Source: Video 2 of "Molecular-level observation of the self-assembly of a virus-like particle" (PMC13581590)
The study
The authors use mass photometry, a label-free optical method in which a particle's contrast is converted to molecular mass, to follow purified mi3 protein in vitro. mi3 is an engineered protein made in E. coli. Three monomers form a trimer (about 108 kDa), and 20 trimers make up a full dodecahedral particle.

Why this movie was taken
To follow one complex for minutes. His-tagged five-trimer rings are tethered to a fluid lipid bilayer confined in a 5 µm circular trap, where they can diffuse; a trap may hold more than one complex. Untagged mi3 solution (88 or 100 nM monomer), which does not bind the bilayer, is then added; recording starts about 20 s later. Left: median-subtracted image, with a dashed circle (presumably the trap edge), clock in seconds and 1 µm scale bar. Middle: mass against time; grey dots are raw data at 250 Hz, black is a 400 ms running median. Horizontal lines are expected masses, numbered in trimers; red means topologically closed structures. Right: a model structure for the labelled oligomeric state, not an image. About 250 s are shown.

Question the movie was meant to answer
Does the mass of a single tethered complex change over time after free subunits are added, and if so, in what manner?

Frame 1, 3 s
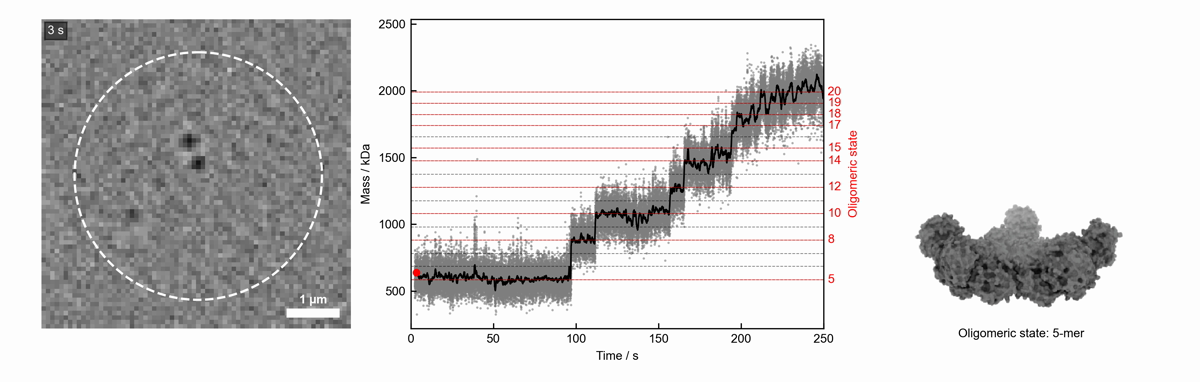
Mi3 is an engineered cage, known from other work to derive from a bacterial aldolase and to be used to display vaccine antigens. Its building block is a trimer, which sits at each of the dodecahedron's 20 vertices and can bind three neighbours along the edges. Five trimers joined in a ring form one pentagonal face. Each ring trimer then has two contacts satisfied and one facing outward, free for growth. A lone trimer docking there would gain only one contact and probably fall off easily, whereas three added trimers could close a second pentagon, giving an 8-mer. This geometry explains why only certain sizes count as topologically closed.

The experiment asks how one ring gains mass from untagged mi3 in solution. His-tags hold the ring on the fluid bilayer, where it can diffuse but not leave the trap, while free subunits do not bind the bilayer.

At 3 s, about 20 s after mi3 addition, the followed complex is still a ring: the marker sits close to the 5-trimer line, slightly above it, within the noise. The trap holds at least two distinct complexes near each other and perhaps a fainter third; which one is tracked is not marked. The plot already displays the whole record, but no growth has happened yet.

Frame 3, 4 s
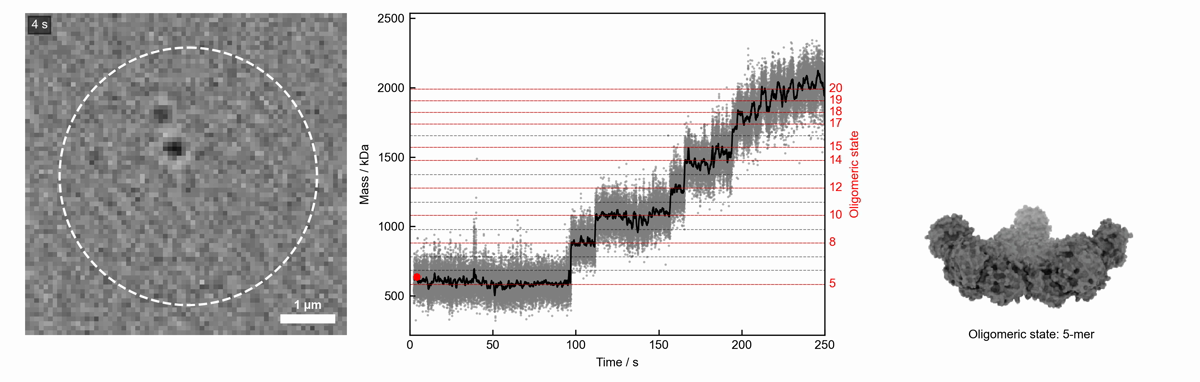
The ring is still a 5-mer: over this second it diffuses on the bilayer without any lasting gain in mass. The marker stays slightly above the 5-trimer line, by less than one trimer and well within the raw scatter. Free mi3 may already be hitting the outward-facing edges, but any trimer that docks and leaves again quickly would be hard to tell from noise here.

The two distinct complexes drift from roughly half a micrometre apart to about one, then partly back. This shows that the His-tag anchors hold them on a fluid membrane without pinning them, and that they are not joined to each other. The lower spot looks darker and broader at 4 s, but with no matching mass step this is probably motion or noise rather than growth.

The possible third complex is no longer clear, so it may have been a small or briefly present species, or just noise.

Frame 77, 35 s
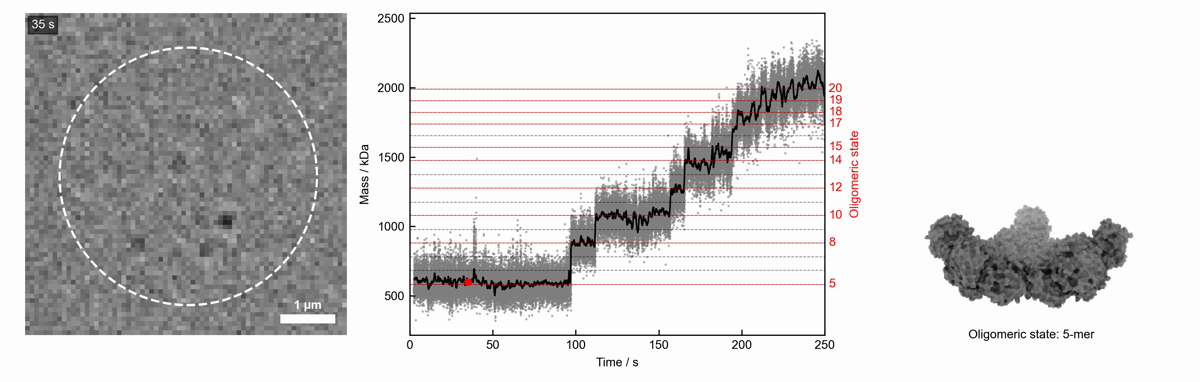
The ring stays a 5-mer for another 31 s, with its mass remaining near the 5-trimer line and no lasting step, despite almost a minute in free mi3. At about 30 nM trimer (if all the monomer is in trimers), several dockings on its five outward edges are plausible in this time. The lag therefore probably reflects trimers leaving before neighbours can join them and close a second pentagon, although slow arrival alone could also explain it.

The tether still holds: a clear complex wanders from near the trap's edge to its centre and back, then lies about 2.6 µm away 5 s later, always inside the boundary.

Only one distinct complex is evident from 9 s on. Its former neighbour may have detached, or it may be too faint to see or have been removed by median subtraction if it stopped moving. Fusion with the tracked ring is unlikely, since that should have raised its mass. A heavier particle outside the trap at 20 s, gone by 25 s, had no effect on the ring.

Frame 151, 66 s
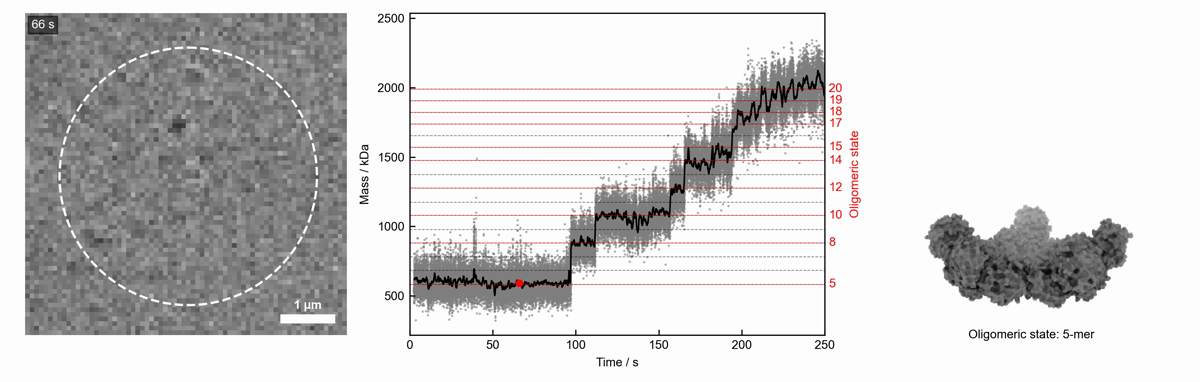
The ring remains a 5-mer after about 86 s in free mi3, so it is stable but slow to extend: its mass stays close to the 5-trimer line and no added subunit is retained. Near 39 s its mass rises by roughly one trimer and falls back within a second or two. A trimer docking through one contact and leaving would look like this, but a second spot lies only about 0.4–1 µm from the complex at 38–39 s, and a few raw points reach nearly twice the ring's mass. Two complexes passing within the optical resolution are therefore the likelier cause.

At 51 s the mass dips by about half a trimer or more for around a second. The ring is then near the trap's edge, where a complex tends to read lighter, so this is poor evidence that a ring trimer left.

The ring's tether also holds, as a clear complex keeps roaming inside the trap. Weaker spots appear apart from it at 50 s and 61 s, so a lighter neighbour may persist, only intermittently detectable.

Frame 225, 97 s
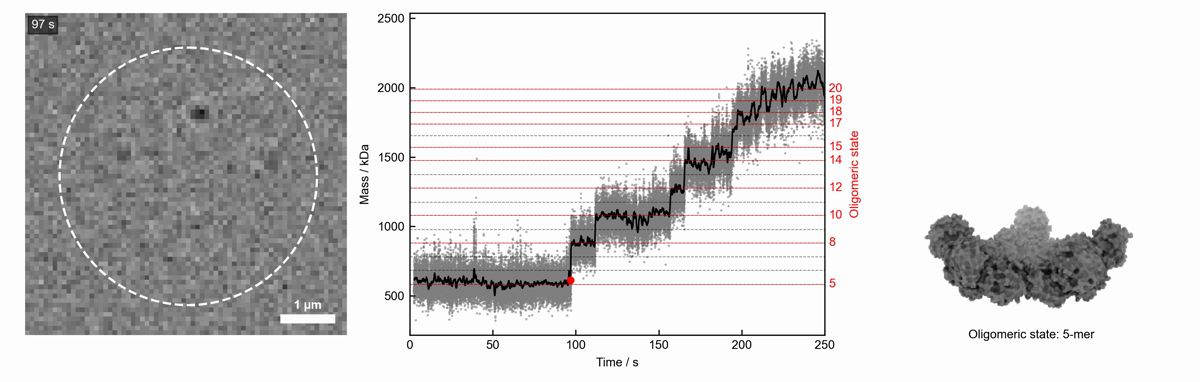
The ring reaches the end of its long lag: it stays a 5-mer through this interval, and at 97 s, nearly two minutes after free mi3 was added, its marker stands at the very foot of the trace's first lasting rise. The mass is barely above the 5-trimer line and the model still shows a 5-mer.

About a second earlier, near 96 s, the mass rises by roughly one trimer and falls back within half a second or so. This could be a single trimer docking and leaving just before growth succeeds. Such short stays are plausible: in the study's other movie, of open tethered oligomers, an extra trimer stays only about 0.1–0.5 s before leaving. However, a fainter spot lies about half a micrometre from the complex at 95 s, so overlap could also explain the bump. No 6- or 7-mer plateau follows.

The lasting rise suggests either a lucky run of trimers, each stabilising the next, or the capture of a small oligomer preformed in solution. The trace alone cannot separate these.

The complex keeps roaming to the trap's edge and back, still tethered. Fainter neighbours lie about 1.6 µm from it at 97 s, so no merger is visible as the step begins.

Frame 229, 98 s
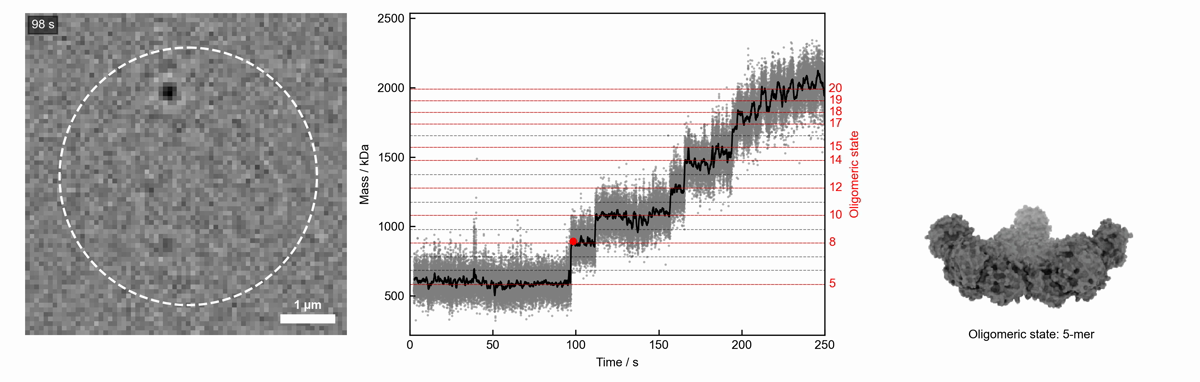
The ring becomes an 8-mer: its mass jumps by almost 300 kDa, about three trimers on the plot's scale, mostly within half a second, then holds at the 8-trimer line for the remaining second. The displayed model still shows a 5-mer, so it lags the measured mass.

Three added trimers are just enough to close a second pentagon sharing an edge with the first. Every trimer then has at least two contacts, which probably explains why this gain holds while a singly attached trimer would soon leave. At about 30 nM, three independent arrivals this fast would need very rapid binding, so a preformed oligomer may have contributed, but the 400 ms median could hide successive additions.

The roaming complex becomes darker as the mass rises, supporting it as the tracked ring. A lighter neighbour is still present after the jump, nearly 3 µm away, arguing against its capture and favouring supply from solution.

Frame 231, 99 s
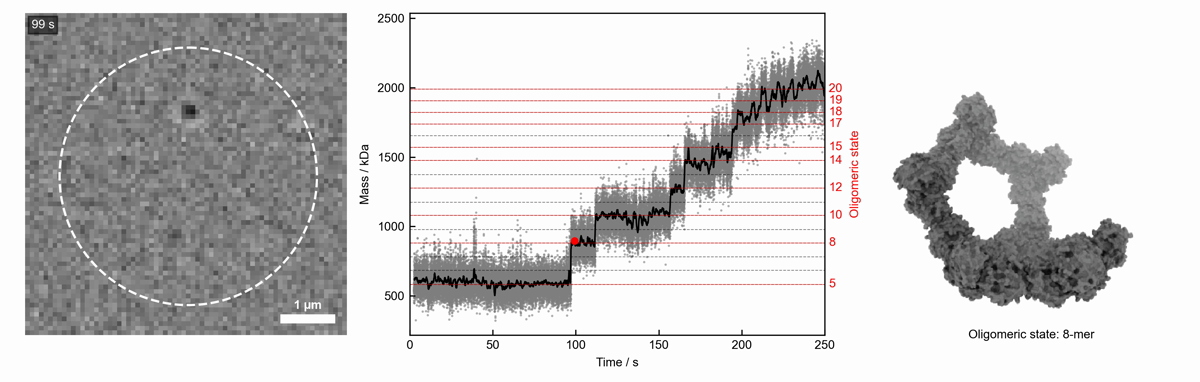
The new 8-mer holds: its mass stays close to the 8-trimer line, with no sign of slipping back towards five. This supports the idea that the gain is locked in by ring closure, although two seconds is a short test. The model has now caught up and draws the second pentagon sharing an edge with the first. It illustrates the inferred shape rather than imaging it.

In that geometry the three added trimers bring four new contacts. The two trimers on the shared edge use all three contacts, and the other six use two each. Beside each end of that edge lies a notch where three sides of a further pentagon's outline meet the existing trimers, so only two more trimers would close it. The next stable size should therefore be a 10-mer, needing fewer arrivals than the first step.

The complex keeps diffusing, and a lighter neighbour reappears about 1.7 µm away, again suggesting it was not absorbed.

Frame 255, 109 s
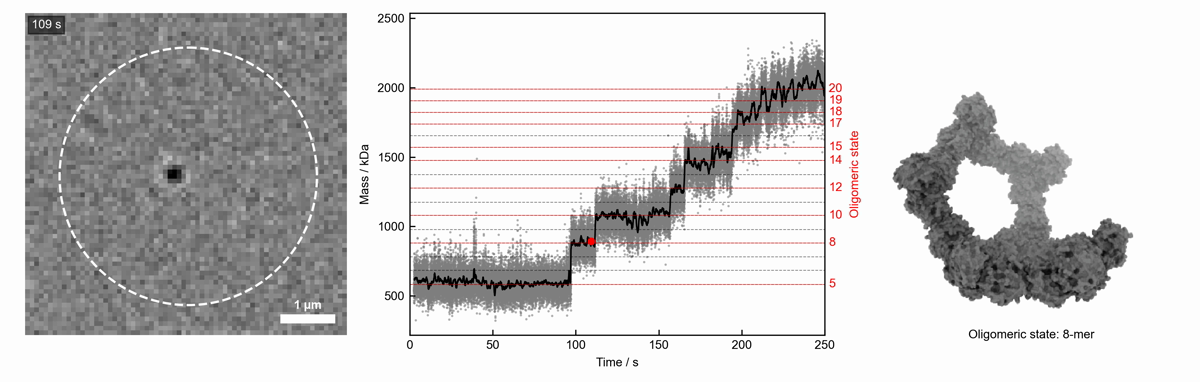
The complex pauses as an 8-mer: for about 12 s since the jump, its mass has stayed near the 8-trimer line without loss or lasting gain. This plateau is far longer than the sub-second rise, strengthening the case that closing the second pentagon made the gain hard to reverse.

The pause also suggests that a fresh barrier follows each closure. Even in a notch, the first incoming trimer can touch only one free arm, so it probably tends to leave unless a second arrives to bridge the gap. That is one weakly held intermediate rather than two, and the 8-mer has two such notches, so this wait should tend to be shorter than the ring's lag. Slow arrival of subunits would also produce a pause, and brief dockings would be buried in the noise.

The 8-mer still roams freely on the bilayer, so growth has not pinned or released it. A faint spot about 2.3 µm away at 104 s is consistent with a separate lighter neighbour.

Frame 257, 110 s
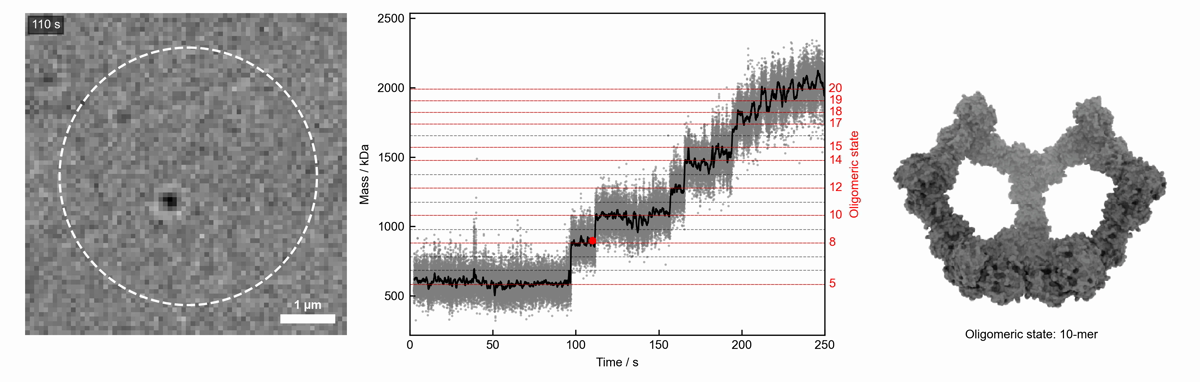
The complex is still an 8-mer by mass at 110 s, but it is about to grow. Its marker stays on the 8-trimer line, while the plotted trace shows the abrupt rise toward the 10-trimer line only a second or so ahead. The model has already switched to a 10-mer, this time ahead of the mass, so its timing cannot date the addition. No new trimer is yet retained, although one briefly docked in a notch could be lost in the noise.

The drawn shape matches the expected next closure: two trimers bridge a notch and complete a third pentagon, so three pentagons meet at one trimer. Those two trimers would create three new contacts and leave every trimer with at least two.

The complex still moves about half to three-quarters of a micrometre between successive views, so its tether remains mobile. Its brief fading comes with no mass loss and is probably motion or noise.

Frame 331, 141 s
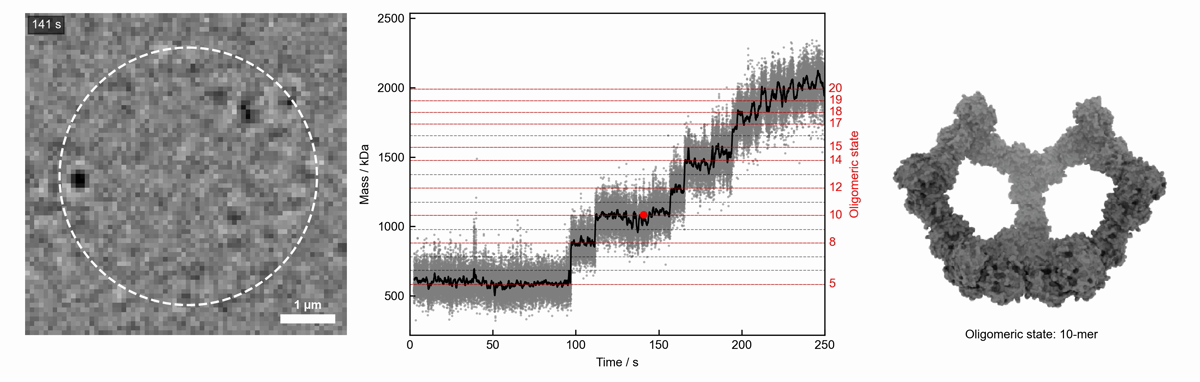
The complex becomes a 10-mer and stays there. Within a few seconds of 110 s its mass rises steeply by about two trimers, then remains near the 10-trimer line for almost 30 s. This matches the predicted closure of a third pentagon. With no lasting 9-mer plateau, the first trimer in the notch probably either left or was quickly locked in by a second, though a preformed dimer of trimers would look the same.

The 10-mer has three equivalent notches, each again needing two trimers, yet has already waited about twice as long as the 8-mer. Notch number alone therefore does not set the timing, and single waits vary by chance.

From about 131 s the mass wobbles low, by up to roughly one trimer at 137 s. The complex spends most of this time on one side of the trap and sits against the edge at the lowest point. A complex of constant size reads several per cent lighter there, so this dip is probably a position effect rather than loss of a trimer. The other dark spots about 3 µm away at 141 s appear only while the whole background is disturbed, so they are probably not complexes and add nothing to its mass.

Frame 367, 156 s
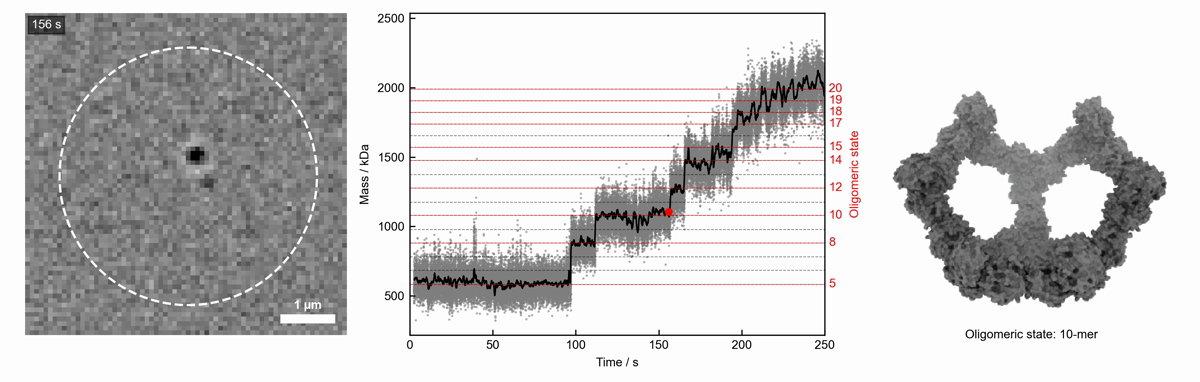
The complex stays a 10-mer for these 15 s, completing a wait of roughly 45 s, and at 156 s it stands at the foot of its next rise, toward the 12-trimer line. Its mass is still slightly low at 143 s, then returns as the complex moves away from that side of the trap and stays on or slightly above the 10-trimer line, by less than half a trimer on average, with no retained 11th trimer. The recovery therefore probably follows the complex's position, not the return of a lost subunit.

The coming gain fits the same rule: two trimers would bridge a notch and close a fourth pentagon.

The tethered complex still crosses micrometres between views. A fainter spot lies about half a micrometre away at 156 s, so proximity no longer argues against its capture. A full ring would add about five trimers on merging, not two, but the spot looks lighter than a ring, so capture of a small tethered oligomer cannot be excluded. Supply from solution remains the simpler reading.

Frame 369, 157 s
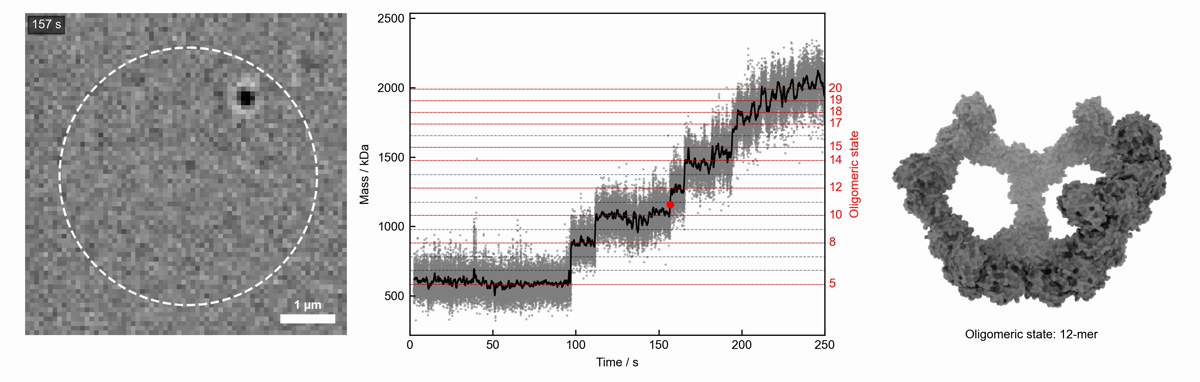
The complex is partway through its third growth step, leaving the 10-mer but not yet holding as a 12-mer. Its mass is still near the 10-trimer line early in this interval, then climbs to about 1,160 kDa, close to the 11-trimer line. A single docked trimer could give this value, but so could a two-trimer gain only partly through the 400 ms median, so it does not prove an 11-mer.

The 12-mer model, again ahead of the mass, shows two trimers bridging a notch and closing a fourth pentagon. That would add three contacts, leave every trimer with at least two, and create four equivalent notches, making 14 the next easy closure.

The complex moves about 1 µm before its mass rises, and the faint neighbour is no longer evident beside it. A merger should have raised the mass already, so this favours supply from solution, though the neighbour is only intermittently detectable.

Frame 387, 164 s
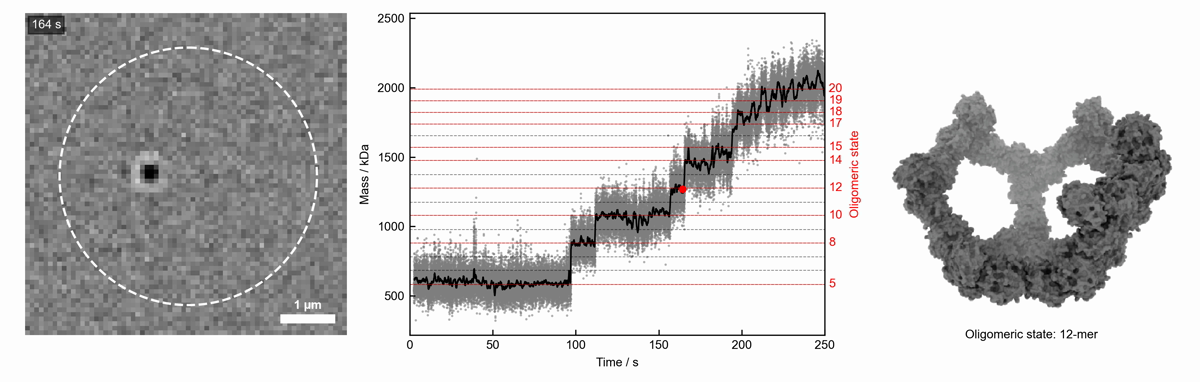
The complex completes its third growth step and holds as a 12-mer. Its mass continues from near 11 trimers at 157 s to just under 12 a second later, then stays close to the 12-trimer line for about 6 s. The value near 11 was therefore passed quickly: any 11-mer lasted a second or so at most, as expected if a trimer held by one contact either leaves or is soon locked in by a second closing the fourth pentagon. A preformed pair of trimers would look the same.

This plateau is about to end, since the trace rises toward 14 a second or so after the marker. The wait is much shorter than the 10-mer's roughly 45 s. Four notches rather than three could explain only a little of that, so chance in trimer arrival and retention probably dominates.

The 12-mer still crosses micrometres on the bilayer. A faint spot remains apart from it, between about 0.5 and 1.7 µm away in several views from 158 to 161 s, which suggests its neighbour was not absorbed.

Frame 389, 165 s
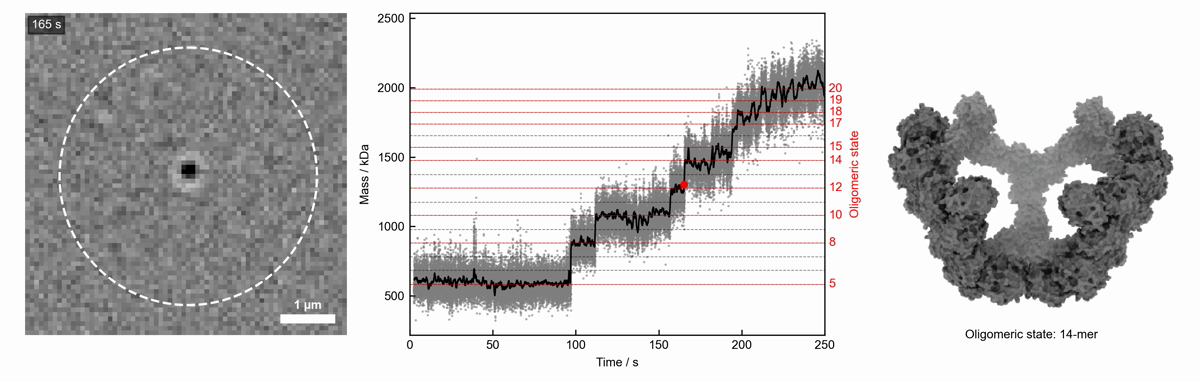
The complex is still essentially a 12-mer, but it stands at the foot of its fourth growth step. Its marker is only slightly above the 12-trimer line, by much less than one trimer, while the trace climbs steeply toward 14 just ahead. No new trimer is yet clearly retained, and the 14-mer model again runs ahead of the mass. The 12-mer's wait therefore ends after about 8 s.

The model adds two trimers that close a fifth pentagon. Filling any of the four notches would surround one pentagon on four of its five sides. The remaining side then needs just one trimer, which would bridge two free arms and gain two contacts at once. The 14-to-15 step should therefore escape the weakly held intermediate that earlier steps required.

The complex still diffuses freely, moving about 0.7 then 1.4 µm between views. No neighbour is evident beside it, which again favours supply from solution, though a faint one could be missed.

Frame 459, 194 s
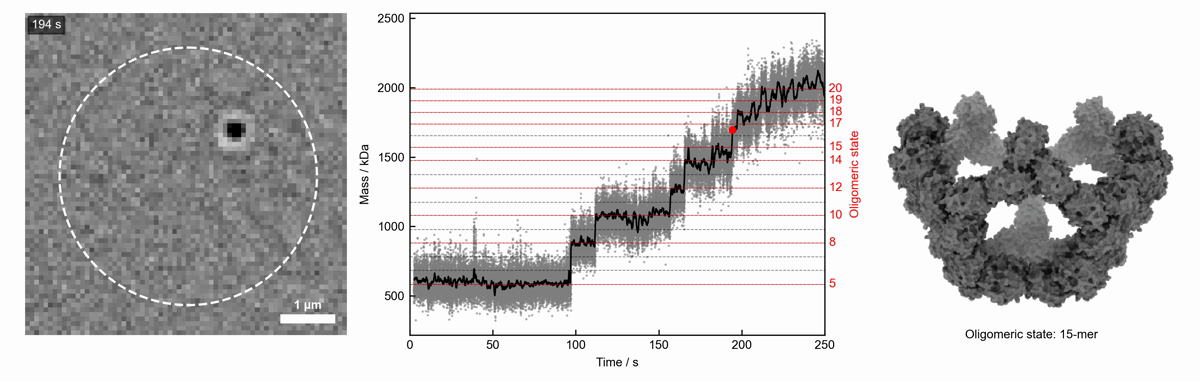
The complex completes its fourth growth step, to a 14-mer, then gains one more trimer and becomes a 15-mer. Its mass reaches the 14-trimer line by 166 s, touches the 15-trimer line for less than a second near 168 s, then stays at or slightly below 14 until about 181 s. It jumps between the two levels around 182–183 s and from 184 to 193 s averages about 90 kDa higher, close to one trimer. The brief visits could be a trimer docking and leaving, but they are hardly larger than the median's wobble. The model switches to 15 at 180 s, before the mass rises.

The lasting gain fits the last gap around one pentagon being filled by a trimer that makes two contacts at once. The 14-mer waited roughly 17 s, so strong binding did not make the step immediate. Probably a trimer still had to reach that one site in the right orientation.

The 15-mer model has six closed pentagons and lacks only the opposite five-trimer ring. Growth should again need two trimers to close a pentagon. After roughly 10 s it has begun: the mass at 194 s lies between 16 and 17 while the model lags at 15. A lasting 16-mer cannot be inferred from this rising point.

